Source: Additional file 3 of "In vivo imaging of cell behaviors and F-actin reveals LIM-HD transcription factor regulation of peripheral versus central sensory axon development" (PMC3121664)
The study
The authors film single Rohon-Beard (RB) neurons, sensory neurons of the dorsal spinal cord, in living, anaesthetised zebrafish embryos. They follow cell shape and filamentous actin (F-actin) as the axons develop, in wild type and after disruption of LIM-HD transcription factor activity. An RB neuron normally has two central axons, which run forwards and backwards within the spinal cord, and one peripheral axon, which goes to the skin.

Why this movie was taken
It is part of the wild-type description of F-actin. A single RB neuron mosaically expresses mCherry-UtrCH (actin-binding domain of utrophin) under the -3.1ngn1 element; it is shown in grey, and brighter signal means more F-actin probe. Single panel, confocal projections, dorsal-lateral view, anterior to the left. One image per minute for about 240 min, from 17 to 21 hours post-fertilization, at 28°C; clock in minutes. Scale bar 25 µm. Part of the cell leaves the focal plane for some of the movie. The caption cites Figure 3A, but the text and marker point to Figure 4A.

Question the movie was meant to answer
Where is F-actin in the neuron, and does its distribution change as the cell develops?

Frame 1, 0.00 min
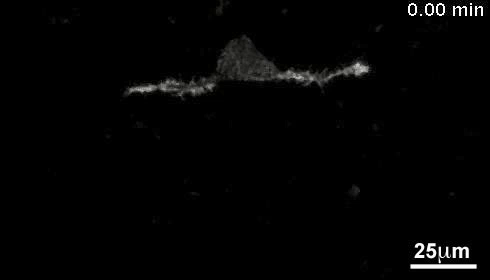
This Rohon-Beard neuron is a mechanosensory cell of the dorsal spinal cord, caught early in building its axons. Two central axons run forwards and backwards within the cord, and a single peripheral axon must leave it to innervate the skin. Growth depends on actin: filaments polymerising against the membrane push out filopodia and lamellipodia, while myosin-driven retrograde flow and adhesion determine whether the tip advances. mCherry-UtrCH binds filamentous actin, so its signal maps where filaments are concentrated, although unbound probe and cell thickness also contribute, especially in the soma. The movie asks whether that map shifts as axons grow and branch.

At 17 hours the neuron has already polarised along the body axis, with an anterior and a posterior process each reaching roughly 35 µm from the soma; these are most likely the two central axons. F-actin is concentrated in them, brightest in the posterior tip, which is probably a growth cone, and along much of the anterior process. Short protrusions stud both shafts, so actin-based protrusion does not appear confined to the tips. The soma is dim and diffuse, with only a slightly brighter basal edge. No peripheral axon is visible, so it has either not formed or lies outside the imaged volume.

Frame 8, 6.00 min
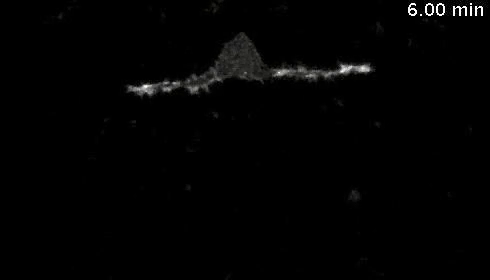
Both central axons are remodelling their actin faster than they are lengthening. The posterior tip gains only a micron or two, while the anterior tip draws back a few microns by about 3 min and then largely recovers, so protrusion and retraction nearly balance over these six minutes. Short protrusions along both shafts change from one minute to the next, which suggests rapid filament assembly and disassembly there as well as at the tips.

F-actin becomes more concentrated distally. The anterior tip changes from a thin taper to a brighter, blunter ending with small spikes, and the rounded posterior ending becomes an elongated, bright one, both consistent with active growth cones. Meanwhile the soma's posterior shoulder narrows without any marked cortical enrichment of the probe. Cytoplasm redistribution, modest cortical tension or pressure from unlabelled neighbours could explain this; the movie cannot separate them. There is still no visible peripheral axon.

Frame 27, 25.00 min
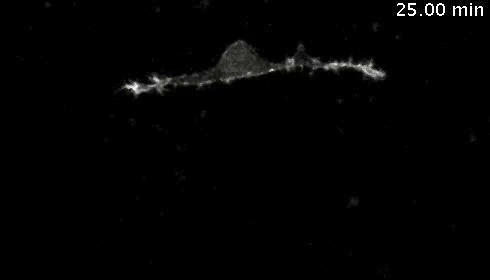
The neuron is now extending its posterior central axon steadily, while the anterior one explores without advancing much. The posterior tip gains roughly 5 µm in 19 minutes and spreads into a spiky, F-actin-rich growth cone, suggesting that polymerisation and adhesion there outpace retrograde flow. The anterior tip first shortens and blunts, then regains the loss and sends a fine filopodium forward by 25 min, so net growth is small.

The shafts also probe dorsally. A long filopodium rises from the anterior axon at 15–19 min but has collapsed by 22 min. On the posterior axon, a region that kinks at 12 min keeps making dorsal protrusions and by 25 min bears a broad-based, dim one. This could be a nascent side branch, perhaps even a peripheral one, but it may equally be transient.

The soma becomes lower and rounder, and F-actin now lines its basal edge, continuing into both axon bases. This cortical band could support tension or adhesion; neither is measured here.

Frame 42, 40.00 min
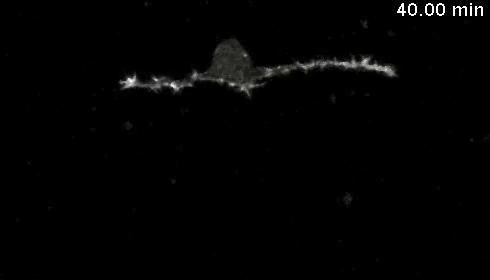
The neuron is now concentrating protrusive actin at the ventral, posterior corner of its soma. A small spike appears there at about 30 min, becomes an F-actin-rich outgrowth by 33 min and persists with changing shape to 40 min, when a second thin process also runs posteriorly from its base. It arises from the basal edge that was already lined with actin, so local polymerisation there probably drives it. It outlasts most earlier filopodia and points ventrally, making it a candidate for the peripheral axon, though it could still retract.

The dorsal protrusion on the posterior axon thins and is gone by about 34 min, so it was transient and not a new branch.

The posterior axon gains roughly 7 µm relative to the soma. The anterior one extends about 3 µm by 30–33 min, then pulls back past its starting point from 35 min as its actin gathers into a compact, spiky tip. The soma becomes narrower and more upright, with thinner axon bases; cytoplasmic redistribution or cortical tension might contribute.

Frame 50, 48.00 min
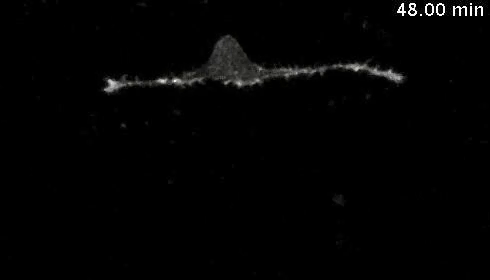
The neuron is now driving its anterior central axon forward, ending that axon's earlier stop-and-go phase. From about 41 min the tip advances almost every minute, gaining roughly 5 µm relative to the soma, and spreads into a forked, F-actin-rich growth cone. The shaft just behind it thins, straightens and loses many protrusions, while a brighter actin segment persists closer to the soma. This pattern fits growth-cone traction pulling the shaft taut, although lower local actin assembly could also explain the smoother shaft. The posterior axon gains ground until about 44 min, then pauses.

The ventral spike at the soma's posterior corner does not elongate. It shortens and broadens by 43 min into an F-actin-rich flap along the basal edge, which flattens into a low, spiky band by 48 min. This weakens the case for it as the peripheral axon, but the site remains protrusive.

The soma broadens at its base as cytoplasm fills both axon bases, probably through redistribution; tension from the axons may contribute.

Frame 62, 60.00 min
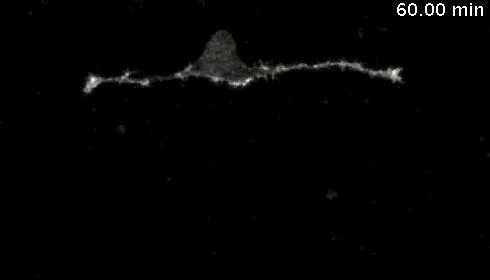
The neuron keeps extending its anterior central axon, which gains roughly 4 µm relative to the soma. At 50–54 min its growth cone holds a long, F-actin-rich ventral prong ahead of the rest; by 60 min the tip has consolidated into a broad, bright ending further forward. The posterior axon instead draws back slightly until about 54 min, while a dorsal protrusion stands just behind its tip, then regrows a small net distance and spreads into a forked growth cone.

The anterior shaft did not stay smooth: it makes new filopodia from 50 min, including one crossing it at 56 min that is soon gone. By 60 min its F-actin lies in separate clusters, at the tip, mid-shaft and base, with a thin, dim stretch between. Local assembly sites probably switch on and off, though stretching could thin the gap.

The soma's ventral edge sends out another short spike at 52–56 min, then returns to a bright basal band at its posterior corner. It remains protrusive, but no peripheral axon has been established.

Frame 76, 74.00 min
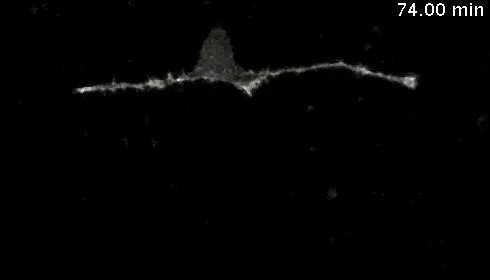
The neuron is now concentrating F-actin at one ventral site and pushing out a protrusion there. The basal actin band withdraws from most of the soma's underside and condenses into a compact, bright patch at the posterior corner by 65–69 min. By 74 min this patch has become a pointed ventral outgrowth on a broad base, at the start of the posterior axon. Sustained local polymerisation probably drives it. Rohon-Beard peripheral axons are known to arise from the soma or a central axon, so this is again a plausible precursor, but earlier spikes here collapsed.

The posterior axon pauses until about 67 min, then gains roughly 5 µm by 74 min. Its forked growth cone slims, sends filopodia from the shaft behind it, then rounds into a bright club. The anterior axon advances only about 2 µm net, mostly before 67 min, and its tip tapers.

F-actin refills the dim gap in the anterior shaft while new spiky clusters form nearer the soma, favouring shifting assembly sites over stretching alone.

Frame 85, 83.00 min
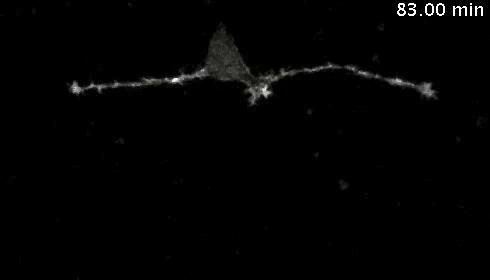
The neuron is turning its ventral outgrowth into something that looks like a small growth cone. The single point at 74 min becomes a spiky ending by 77 min and splits into two short prongs by 79 min. The posterior prong carries very bright F-actin, and by 83 min both form a larger, multi-lobed ending slightly further ventral. This outgrowth has persisted while changing shape and now has its own F-actin-rich tip on a dimmer base, which strengthens the case for a nascent peripheral axon. It remains short and could still retract.

The soma's posterior-ventral corner draws out into that base as its anterior foot narrows and basal F-actin fades. Cytoplasm probably flows into the outgrowth, perhaps helped by traction from its tip.

Both central axons still grow, each by roughly 4–5 µm relative to the soma, and their tapered tips respread into spiky growth cones by 83 min. A dorsal protrusion at the posterior axon's bend disappears by 81 min.

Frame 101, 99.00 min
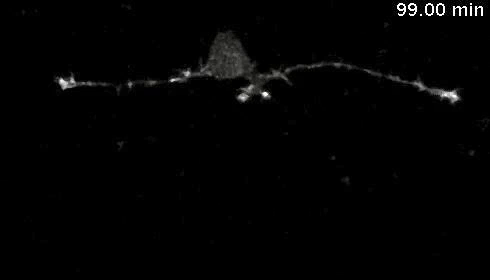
The neuron is concentrating F-actin at its growing ends, and the ventral outgrowth now has a divided tip. Its lobed ending spreads along the body axis between 88 and 96 min, then resolves by 99 min into two short arms with very bright ends on a dim stalk. It gains almost no ventral distance, so it is probably exploring rather than extending. Its persistence keeps it the best candidate for the peripheral axon, and one arm may yet be withdrawn.

The anterior axon barely advances until about 94 min while its growth cone reshapes, then gains roughly 6 µm relative to the soma in five minutes. As it surges, the shaft behind dims and breaks into patches, with F-actin left at the tip and near the soma. Stretching or local filament disassembly could cause this. The posterior axon gains about 7 µm, pausing near 91 min with a tapered tip before brightening. A new filopodium leaves its base by 99 min.

The soma's pointed dorsal end rounds off, probably through cytoplasmic redistribution.

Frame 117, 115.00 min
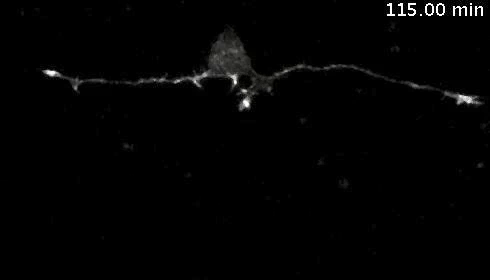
The neuron is resolving its ventral outgrowth in favour of one arm. Both arms carry F-actin-rich ends at 102–104 min; by 107–110 min the anterior arm is the longer, then the posterior arm's bright tip fades. By 115 min F-actin is concentrated in the anterior ending, now roughly 3 µm further ventral, with only short, dim remnants posteriorly. Selective stabilisation of one tip probably explains this and strengthens the peripheral-axon interpretation, although the process remains short.

The soma's basal edge also forms a new spike at about 107 min, which brightens and by 115 min seems to enclose a small gap with the outgrowth. Contact is uncertain, because projection could superimpose separate processes.

Both central axons surge at first. The posterior one gains roughly 9 µm by 107 min, then stalls. The anterior one gains a similar distance by 110 min, then pulls back about 4 µm as its growth cone condenses into a compact club, while a ventral protrusion grows from the shaft behind it after 111 min. That protrusion may compete with the tip, or the retreat may simply leave it standing. The shaft's dim gap at 112 min refills by 115 min, favouring rapid local actin turnover over lasting stretch.

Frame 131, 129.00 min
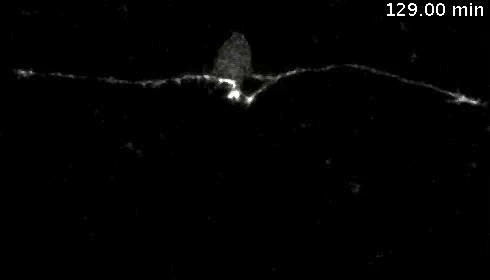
The neuron is shifting ventral F-actin to a second outgrowth on its soma. The basal spike noted at 115 min lengthens and branches by 122 min, then gathers into a very bright, lobed ending by 127–129 min, joined to F-actin along the soma's underside. The older outgrowth stops advancing, draws back about 1 µm and becomes a thin, taut-looking strand from the posterior axon with a small bright tip. Sustained local assembly probably now favours the newer site. This weakens the earlier case for a single selected arm: either process could become the peripheral axon. Their tips nearly meet, but projection cannot establish contact.

The soma narrows and rounds as its posterior foot thins to a slender strand, probably through cytoplasmic redistribution.

The anterior axon advances steadily by roughly 13 µm relative to the soma, its compact tip becoming slimmer and dimmer, while the ventral protrusion behind it withdraws by 124 min. The posterior tip reaches the field edge at 120–124 min; its forked growth cone then reappears within view with no clear net gain.

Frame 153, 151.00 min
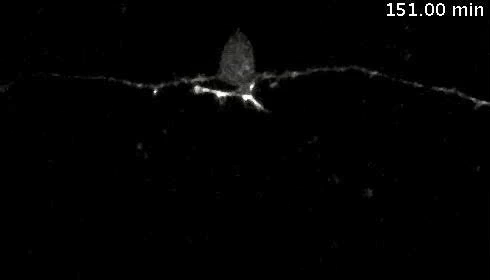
The neuron now commits its ventral F-actin to the soma-derived outgrowth, which becomes a two-armed process. By 133–136 min the basal actin on the anterior side forms a second spiky ending, and both endings share a dimmer neck into which the soma's base tapers, probably carrying cytoplasm. From 140 min the posterior arm lengthens ventrally and backwards, while the anterior arm extends forwards beneath the central axon, ending in a small bright knob by 151 min. Sustained polymerisation at both tips probably drives this early branching.

The older strand from the posterior axon stays whole to about 141 min, then shortens and dims from 142 min, leaving a faint stub a few microns long at 151 min. The neuron is therefore withdrawing it, contrary to my earlier favoured reading; the soma outgrowth is now the stronger candidate for the peripheral axon.

Both central axons reach the field edges, so their tip actin can no longer be followed reliably. Their visible shafts dim but still make short protrusions; reduced local F-actin or focus could explain the dimming.

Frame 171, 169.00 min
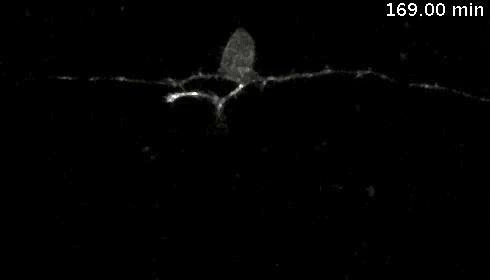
The neuron has rebuilt its soma-derived outgrowth into a new fork, withdrawing one arm and branching from the other. The posterior arm shortens by 154 min, is a blunt stub at 157 min and is gone by 163 min, so the two-armed process I described was not a settled branching pattern. Meanwhile a small ventral spike midway along the anterior arm persists, broadens at about 160 min and lengthens into a dim process almost one soma width long, with a faintly splayed end. Local filament assembly probably started this branch. As it extends, the shared stalk bends ventrally into a straight-sided Y, which suggests traction, though not proof of it. Its dimness may mean less F-actin or exit from the focal plane.

The anterior ending spreads near the central axon until about 163 min, perhaps touching it, then separates and advances forwards with a bright, smooth distal segment. This persistent, branched process strengthens the case for the soma outgrowth as the peripheral axon.

The old strand's faint stub on the posterior axon is gone by about 155 min, and at 168 min a new short ventral spike appears a few microns nearer the soma. The central shafts stay dim and patchy, with brief protrusions.

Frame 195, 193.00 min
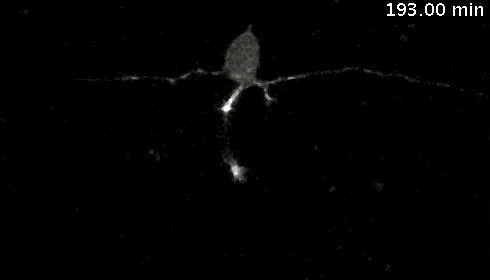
The neuron now commits to the ventral branch, which becomes a convincing peripheral axon. The anterior arm I described as advancing shortens by 173 min and is gone by 177 min, leaving an F-actin-rich knob at the old fork. The ventral branch keeps lengthening. Its faint distal end first leans anteriorly, from 176 to 183 min; a second arm then grows posteriorly by 185 min while the anterior one fades by about 191 min, and by 193 min a bright, broad growth cone lies almost two soma heights below the cell. Selective stabilisation of one tip probably explains this repeated branching and pruning. The dim stretch between knob and growth cone probably reflects a detour out of focus, perhaps where the axon leaves the cord, so the tip's sudden brightening may be partly refocusing rather than new F-actin.

The new spike at the posterior axon's base, close to the soma, grows into a short, forked protrusion, so this side of the cell keeps starting ventral processes. The soma holds a thin dorsal spike from 177 min, while the central shafts look smoother, with fewer protrusions.

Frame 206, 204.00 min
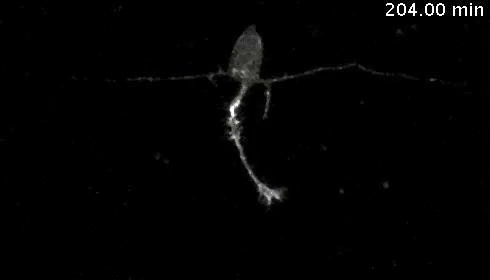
The neuron is now extending an unmistakable peripheral axon, which lengthens and turns posteriorly. Its growth cone advances about 14 µm, or two-thirds of a soma height, fanning out by 197 min, sending a long posterior filopodium at 200 min and splaying into several F-actin-rich prongs by 204 min. Biased protrusion on its posterior side probably steers it, although no guidance cue is visible.

A continuous shaft joins the growth cone to the soma at 201 min, appearing from one minute to the next. So abrupt a change over many microns supports my earlier view that the dim stretch was at least partly out of focus, though F-actin filling the shaft could contribute. The bright knob at the old fork breaks into short lateral spikes at 197–200 min, then F-actin spreads down the proximal shaft, which bristles with protrusions while the distal shaft stays smoother.

At the posterior axon's base, the forked protrusion loses its posterior arm and the ventral arm lengthens into a straight process about 12 µm long. Its fate remains open. The soma's dorsal spike withdraws. The central shafts stay mostly smooth, but new spikes stand on the anterior one next to the soma by 204 min.

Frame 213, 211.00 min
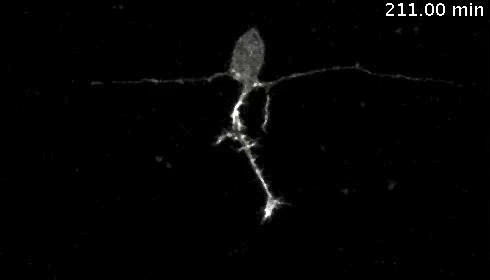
The neuron redirects its peripheral axon ventrally and starts what may be a side branch from the proximal shaft. By 206–207 min the growth cone divides its protrusive actin between a posterior prong and a new ventral one. The ventral prong then becomes the F-actin-rich front, while the posterior one shrinks to a thin filopodium, so the posterior turn I described did not persist. The tip gains only about a quarter of a soma height, but the curved shaft straightens behind it, suggesting tension from an adherent growth cone.

The proximal F-actin cluster shifts from many short spikes to fewer, longer protrusions. An anterior spike lengthens from 209 min and becomes a forked arm by 211 min, opposite shorter posterior protrusions. In other sensory neurons, actin patches seed filopodia, and those entered by microtubules can mature into branches (PMC8899016); whether this arm survives is open. The whole image, soma and debris included, brightens by about a third at 211 min, so that jump is an imaging change and not new F-actin.

The straight process at the posterior axon's base lengthens by about 4 µm and its tip curls, so it remains a possible second ventral process. Spikes at the anterior axon's base are gone by about 210 min.

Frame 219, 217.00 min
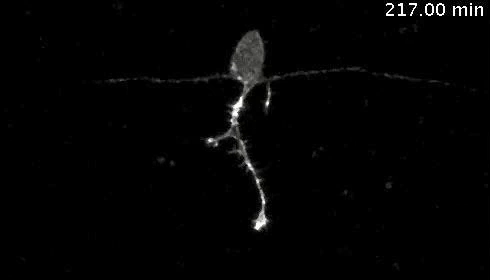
The neuron is turning the anterior side arm of its peripheral axon into a more branch-like process. The arm persists throughout, its base broadens into a triangular junction by 213–214 min, and F-actin gathers into a compact, lobed ending as the arm lengthens by about a third. By 217 min the junction is smooth and dim, while bright, spiky F-actin remains in the shaft nearer the soma. This suggests that assembly has shifted from the branch point to the arm's own small growth cone. In other neurons, microtubule entry stabilises such branches; microtubules are not labelled here.

The main growth cone loses its posterior prong by about 214 min, becomes compact and advances only slightly, ventrally and a little anteriorly. The shaft behind it curves again and keeps short spikes, so the straightening I attributed to tension did not last.

The process at the posterior axon's base holds its length until about 215 min, then shortens by over a third, with F-actin left near its tip. This weakens its case as a second peripheral axon.

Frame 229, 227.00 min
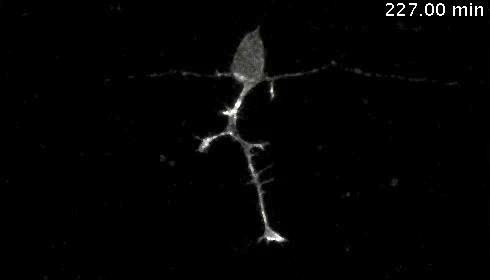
The neuron is starting a second side branch on its peripheral axon, repeating the sequence seen in the anterior arm. Just distal to that arm, F-actin gathers at a short posterior spike by 219 min; the spike lengthens by 222–225 min, and by 227 min has a broad triangular base and a splayed tip. The shaft kinks toward it, suggesting that the protrusion adheres and pulls, though widening of the base could also shift the shaft. Two longer filopodia persist farther down the same side from about 222 min, without such bases.

The anterior arm survives, lengthens slightly and spreads from a tapered fork into a broad, ventrally bent growth cone. The main growth cone advances about a third of a soma height and turns posteriorly, its F-actin now lining a wide leading edge ahead of a dimmer centre, consistent with polymerisation at the front.

The process at the posterior axon's base shortens again by 222 min, further weakening its candidacy. The soma regrows a short dorsal spike.

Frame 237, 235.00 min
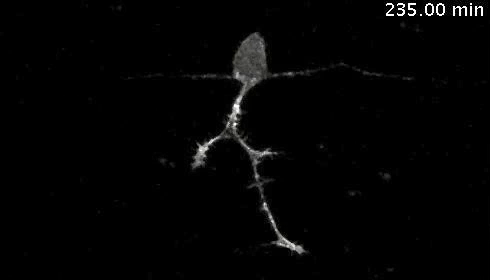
The neuron now has a single peripheral axon with two side arms, because the competing process at the posterior axon's base shrinks to a stub by 230 min and is gone by 234 min. That rules it out as a lasting second peripheral axon.

The second side branch first shortens to a compact, F-actin-rich tip at 230 min, then forks and regrows beyond its earlier length, ending in a fine filopodium. Its broad triangular base persists, so a retracting tip need not mean branch loss. The anterior arm grows ventrally, its rounded ending becoming a larger, spiky growth cone. Farther down the shaft, the paired posterior filopodia give way to one, opposite a new anterior filopodium, still without a broad base.

The main growth cone moves slowly until about 232 min, then advances posteriorly and ventrally as it narrows, probably through biased assembly at its leading side. Proximal F-actin changes from a few long spikes to scattered clusters with many short ones, suggesting continued local turnover. The soma's dorsal spike withdraws.

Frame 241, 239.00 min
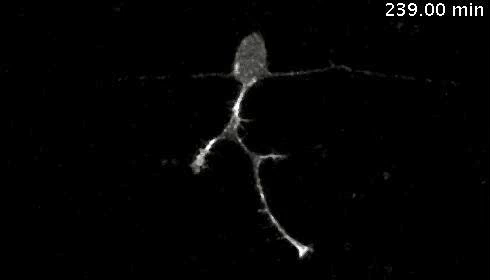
The neuron is consolidating its peripheral axon, withdrawing side filopodia while both side arms remain. The mid-shaft pair, which never gained a broad base, shrinks by 236 min and is gone by 238 min. The second side branch keeps its smooth, triangular base, loses its fork, and ends as a straight, slightly longer process. In these two arms the broad base continues to accompany survival, perhaps because microtubules enter there, though they are unlabelled.

The main growth cone keeps advancing posteriorly, by about 3 µm in four minutes. Its trailing anterior filopodium is withdrawn by 239 min, leaving F-actin in a compact, flared tip on a smoothly curved shaft. The anterior arm barely lengthens; its tip rounds up, then F-actin strengthens in the shaft just behind. The soma keeps bright F-actin patches on its anterior-basal edge and where the peripheral axon leaves it.

Over the whole movie, F-actin shifted from the early central axons and soma base to the peripheral axon's growing tips and shifting shaft patches, while the visible central shafts became dim, with occasional spikes. Most of that dimming came before the lasting peripheral axon emerged. The central tips lie out of view.

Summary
This Rohon-Beard neuron builds its axons by assembling F-actin at many sites and keeping few of the resulting protrusions. At 0 min it already has two central axons with spiky, F-actin-rich tips and shafts. They lengthen in fits and starts, and from about 120–150 min their tips reach or leave the field. F-actin lines the soma's basal edge by 25 min, and short-lived ventral spikes form there from about 30 min. A longer-lasting outgrowth at the start of the posterior axon, present from 74 min, retracts from about 142 min and is gone by about 155 min. Another from the soma, first seen at 107 min, forks and prunes repeatedly. Its ventral branch becomes the peripheral axon, with a clear growth cone by 193 min and a continuous shaft from 201 min, when it probably comes into focus. A rival process near the posterior axon's base, begun at 168 min, reaches about 16 µm and disappears by 234 min. By 239 min the peripheral axon carries two side arms. Probably local polymerisation drives protrusion, while adhesion and microtubules, not labelled here, decide which survive.

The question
The movie answers this partly: the locations are clear, but the amounts are not. F-actin concentrates in growth cones, filopodia and shifting shaft patches, while most of the soma stays dim and diffuse apart from basal patches. Its distribution does change. It fills the central axons at 0 min, also lines the soma's basal edge at 60 min, and is brightest in ventral outgrowths at 129 min. At 204 and 239 min it is strongest in the peripheral axon, in the proximal shaft, growing tips and, by 239 min, the anterior arm. The central shafts fall to about a third of their starting signal by 100–110 min and to under a quarter by 200 min, while the soma does not dim, so bleaching is unlikely. Part of the cell leaves focus, the central tips are lost late, the whole image brightens by about a third at 211 min, and no volume marker corrects for thickness. This is one cell.

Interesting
1. The neuron starts several ventral processes but keeps one. The older outgrowth draws back as the soma's grows (129–155 min), and the later rival vanishes by 234 min. In the paper's membrane-labelled wild-type movie (additional file 2), a neuron also loses a spiky posterior-ventral outgrowth before another becomes its peripheral axon. There the first collapses before the second is obvious, so competition is not the only explanation; loss of local support would also fit. Laser-cutting the leading process should rescue a rival if they compete.

2. The two side arms have broad, dim triangular bases and survive, even when a tip retracts (230 min), whereas mid-shaft filopodia without them vanish by 238 min. Such bases may mark microtubule entry: stable filopodia on these axons are often invaded by growing microtubules (PMC5397401). I have low confidence, because the early two-pronged outgrowth and the Y-shaped fork at 169 min also had broad bases and lost arms. Co-imaging EB3 with UtrCH, then locally disrupting microtubules, would test it.

3. The central shafts dim and become smoother mostly before the lasting peripheral axon appears. A pool of actin drained by that axon therefore explains little of it. In additional file 6, a neuron whose peripheral axon fails to initiate, the central shafts also fade several-fold relative to the soma, which points the same way, although that cell expresses DN-CLIM. Maturation or thinning of the growing shaft seems more likely, and focus may add to it. Ratio imaging against a cytosolic marker in deeper stacks would separate these.

